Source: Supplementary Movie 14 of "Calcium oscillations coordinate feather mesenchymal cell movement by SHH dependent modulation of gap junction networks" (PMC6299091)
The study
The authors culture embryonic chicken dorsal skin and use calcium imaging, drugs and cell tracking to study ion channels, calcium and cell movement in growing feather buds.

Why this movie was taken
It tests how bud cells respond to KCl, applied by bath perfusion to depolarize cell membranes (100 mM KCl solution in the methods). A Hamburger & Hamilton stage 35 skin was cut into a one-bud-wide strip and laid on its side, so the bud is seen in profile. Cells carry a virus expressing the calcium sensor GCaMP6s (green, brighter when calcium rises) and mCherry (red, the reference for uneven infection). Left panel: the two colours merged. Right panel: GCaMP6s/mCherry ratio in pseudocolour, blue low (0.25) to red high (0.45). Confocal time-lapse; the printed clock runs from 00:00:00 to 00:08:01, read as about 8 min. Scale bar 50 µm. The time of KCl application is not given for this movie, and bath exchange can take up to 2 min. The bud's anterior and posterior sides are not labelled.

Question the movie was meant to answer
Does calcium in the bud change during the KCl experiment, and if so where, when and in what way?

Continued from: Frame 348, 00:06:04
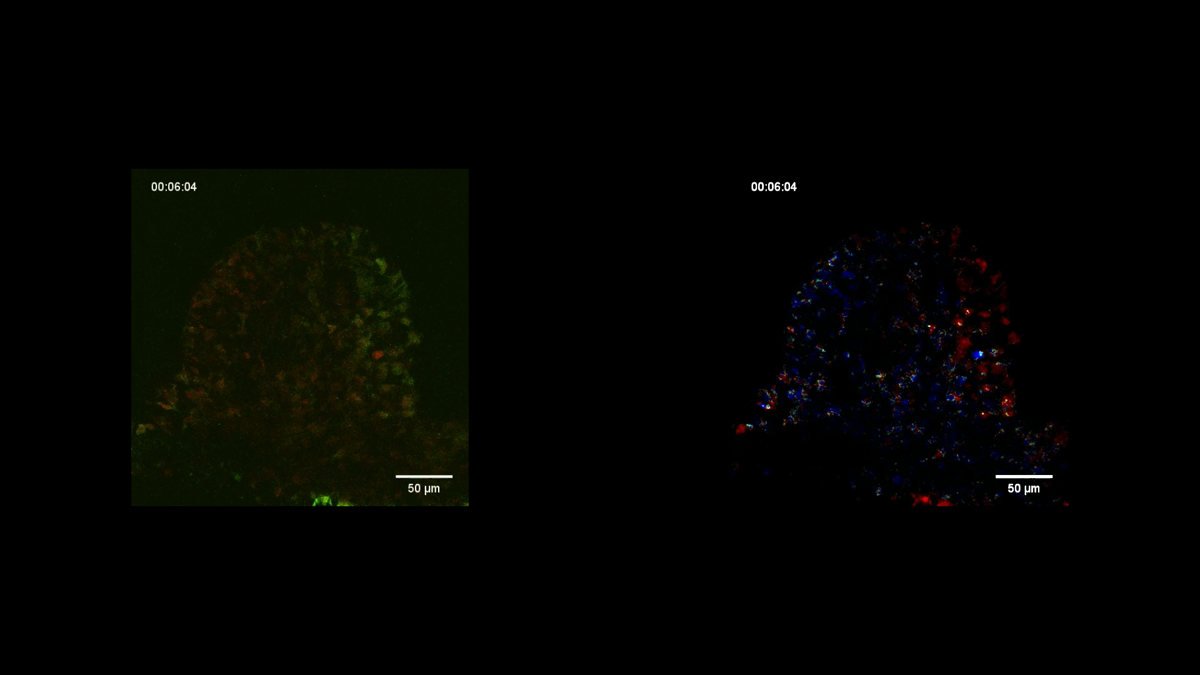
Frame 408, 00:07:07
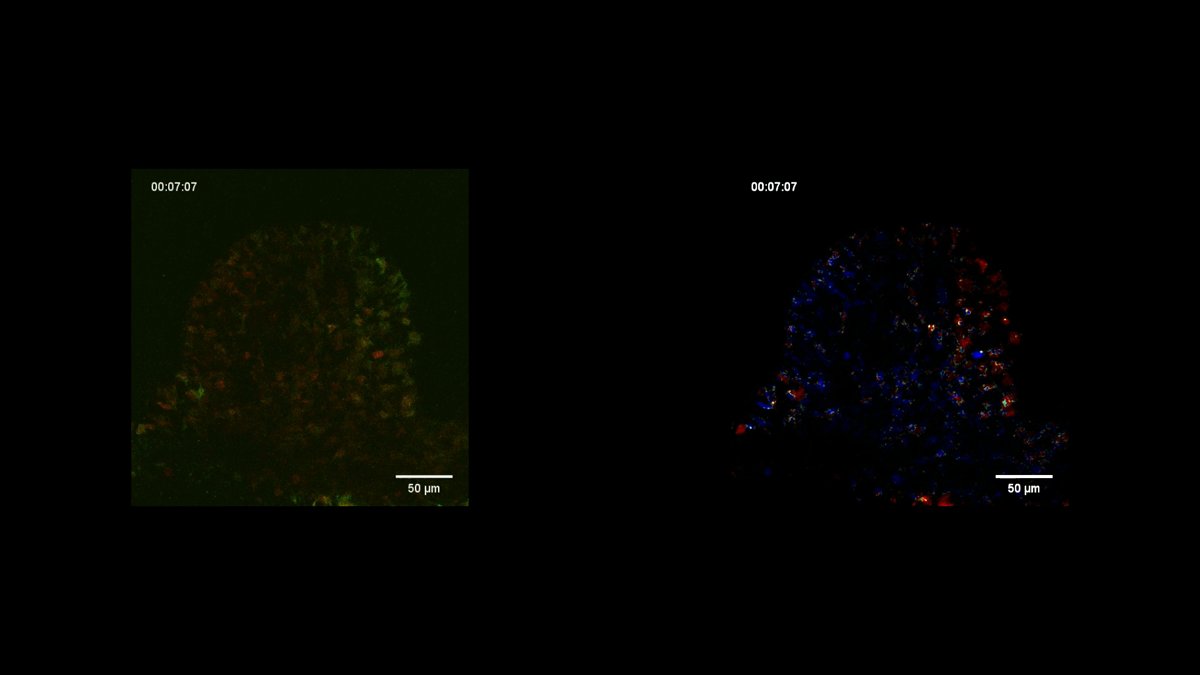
The responding flank leaves its plateau and resumes a slow recovery, three minutes after the KCl label vanished. It holds about half of its peak rise until roughly 00:06:25, then falls to about a third by 00:07:07. Upper, middle and lower cells decline together, but the base is closest to rest, at about a fifth of its rise against a half near the top. Displayed low ratios therefore appear in the lower flank and inner column first, because these cells retain least and not because recovery travels upward. Pumping now outpaces entry or release. Such a long tail exceeds the expected bath exchange, so prolonged entry, store release or slow clearance seems more likely, though potassium retained in the tissue is not excluded.

The opposite flank and lower core are largely at rest, and single-cell activity stands out again. At the base of the opposite flank, one cell's ratio more than triples between about 00:06:54 and 00:07:02, with clear GCaMP6s brightening, and is already falling by 00:07:07. Its neighbours do not follow, so this is probably a spontaneous pulse, not a delayed KCl response.

The deep cells go mostly low around 00:06:35 and fire again by 00:06:54, continuing their earlier rhythm.

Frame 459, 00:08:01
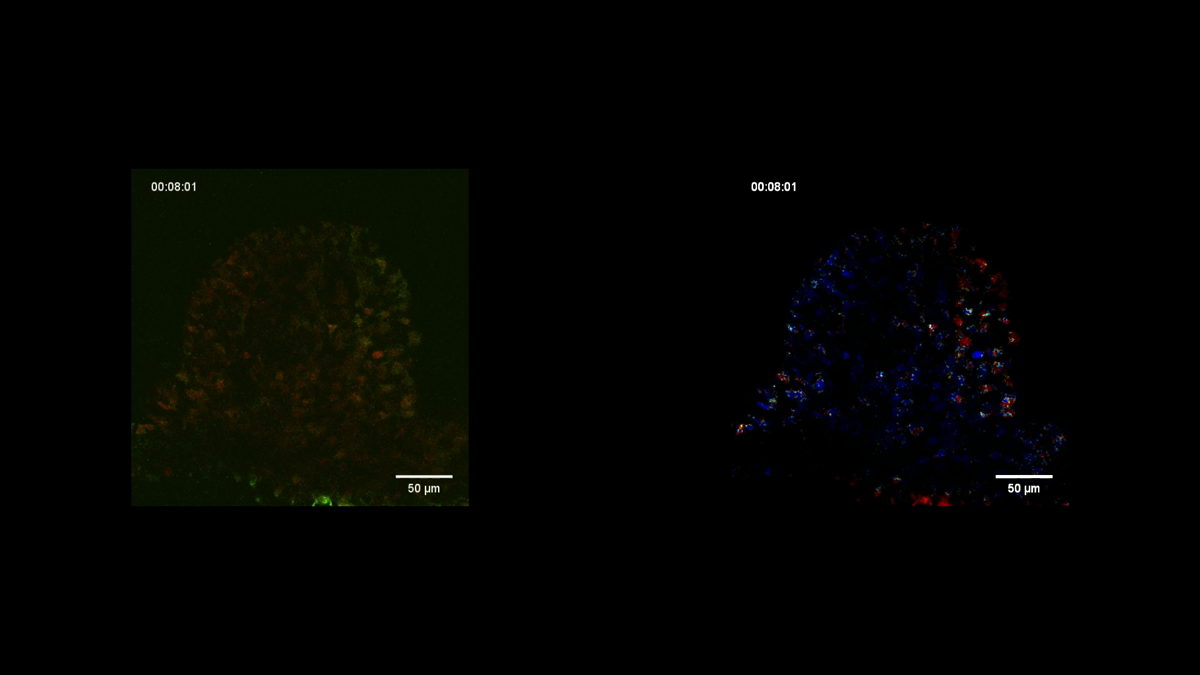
The bud ends the movie with most of its mesenchyme near rest and its responding flank only partly recovered, four minutes after the KCl label vanished. About a fifth of the flank's rise remains overall, near a quarter in its upper cells and under a tenth at its base, and the tip also keeps a small excess. The core is almost back, and the opposite flank ends slightly below its pre-KCl ratio, probably because the downward drift of the sensor signal has continued. The upper cells still read high on the display, but their GCaMP6s keeps fading, including in the conspicuously bright upper cell, so calcium is being cleared slowly there too.

At the base of the opposite flank, the cell that fired alone is back to its earlier ratio by about 00:07:12, confirming a brief pulse. The deep cells go mostly low at about the same time and are high again by 00:08:01.

The bud therefore shows a delayed, bud-wide and largely reversible calcium rise, strongest in one flank and toward the tip, and distinct from spontaneous pulses. This fits depolarization-driven entry, but one recording without channel blockers cannot identify the route, nor say why the regions differ in size and persistence.

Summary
Bud mesenchymal cells keep resting calcium low by pumping it out or into stores. External potassium depolarizes them, and any voltage-gated calcium channels they carry should then admit calcium. For over three minutes the dome, about 100 µm across, stays low apart from isolated pulses and a slow downward drift of the sensor signal, while deep cells beneath it fire repeatedly. The KCl label appears by 00:02:00. From about 00:03:28 the whole dome rises nearly together, most along one flank. It is still climbing when the label disappears by 00:04:03, and all regions peak between 00:04:24 and 00:04:33, near 4.3 times the pre-response ratio in the flank, 4.0 times in the core and 2.7 times in the opposite flank. All then fall together, probably as channels close and pumps clear calcium. The flank stalls at about half of its rise from 00:05:14 to 00:06:25, then declines. At 00:08:01 about a fifth remains there, mostly in its upper part. Deep cells pulse throughout.

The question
Yes: bud calcium rises after KCl, as a delayed, bud-wide elevation graded in size, strongest in one flank and toward the tip. Comparing 00:03:06, 00:03:57 and 00:04:32 shows the rise; 00:06:04 shows the flank's plateau and 00:08:01 its incomplete recovery. The display makes the flank seem to respond first because its cells start near the scale's floor and soon saturate it; the merged channels show a shared time course. The movie answers whether, where and when clearly for this bud, but the entry route only by timing. In a companion movie, a stage-35 bud given nifedipine stays mostly at low ratio through KCl, which supports voltage-gated entry. There is no osmotic control or voltage readout, and the flank cannot be named with certainty.

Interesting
First, one flank and the tip respond most and recover least. Because all regions rise and peak together, uneven potassium arrival is a poor explanation, and a more excitable or better-coupled territory is likelier. A second stage-35 bud, in Supplementary Movie 3, also rises most and recovers slowest on its steeper side. Here too the strong flank is the steeper one, so it is probably posterior, but that is an inference. Feather mesenchyme has functional gap junctions, and Cx43 is reported to help propagate calcium signals there (PMC11161087). Marking the axis, reversing the flow and mapping channels and connexins would test this.

Second, calcium falls quickly at first, then holds at a plateau for over a minute. I am confident of the two phases, not of the cause. Store-operated entry, store release or trapped potassium could hold the plateau. Adding a store-operated channel blocker or removing external calcium at 00:05:15 would separate them.

Third, one strongly mCherry-positive cell within that flank does not respond, although its resting GCaMP6s matches its neighbours'. It may lack channels or coupling, or be unhealthy. Ionomycin at the end would show whether its sensor works. Deep cells, by contrast, pulse about every one to one and a half minutes before, during and after KCl, overlapping at times. They could be a separate cell type with a store-driven rhythm, or lie beyond the potassium.

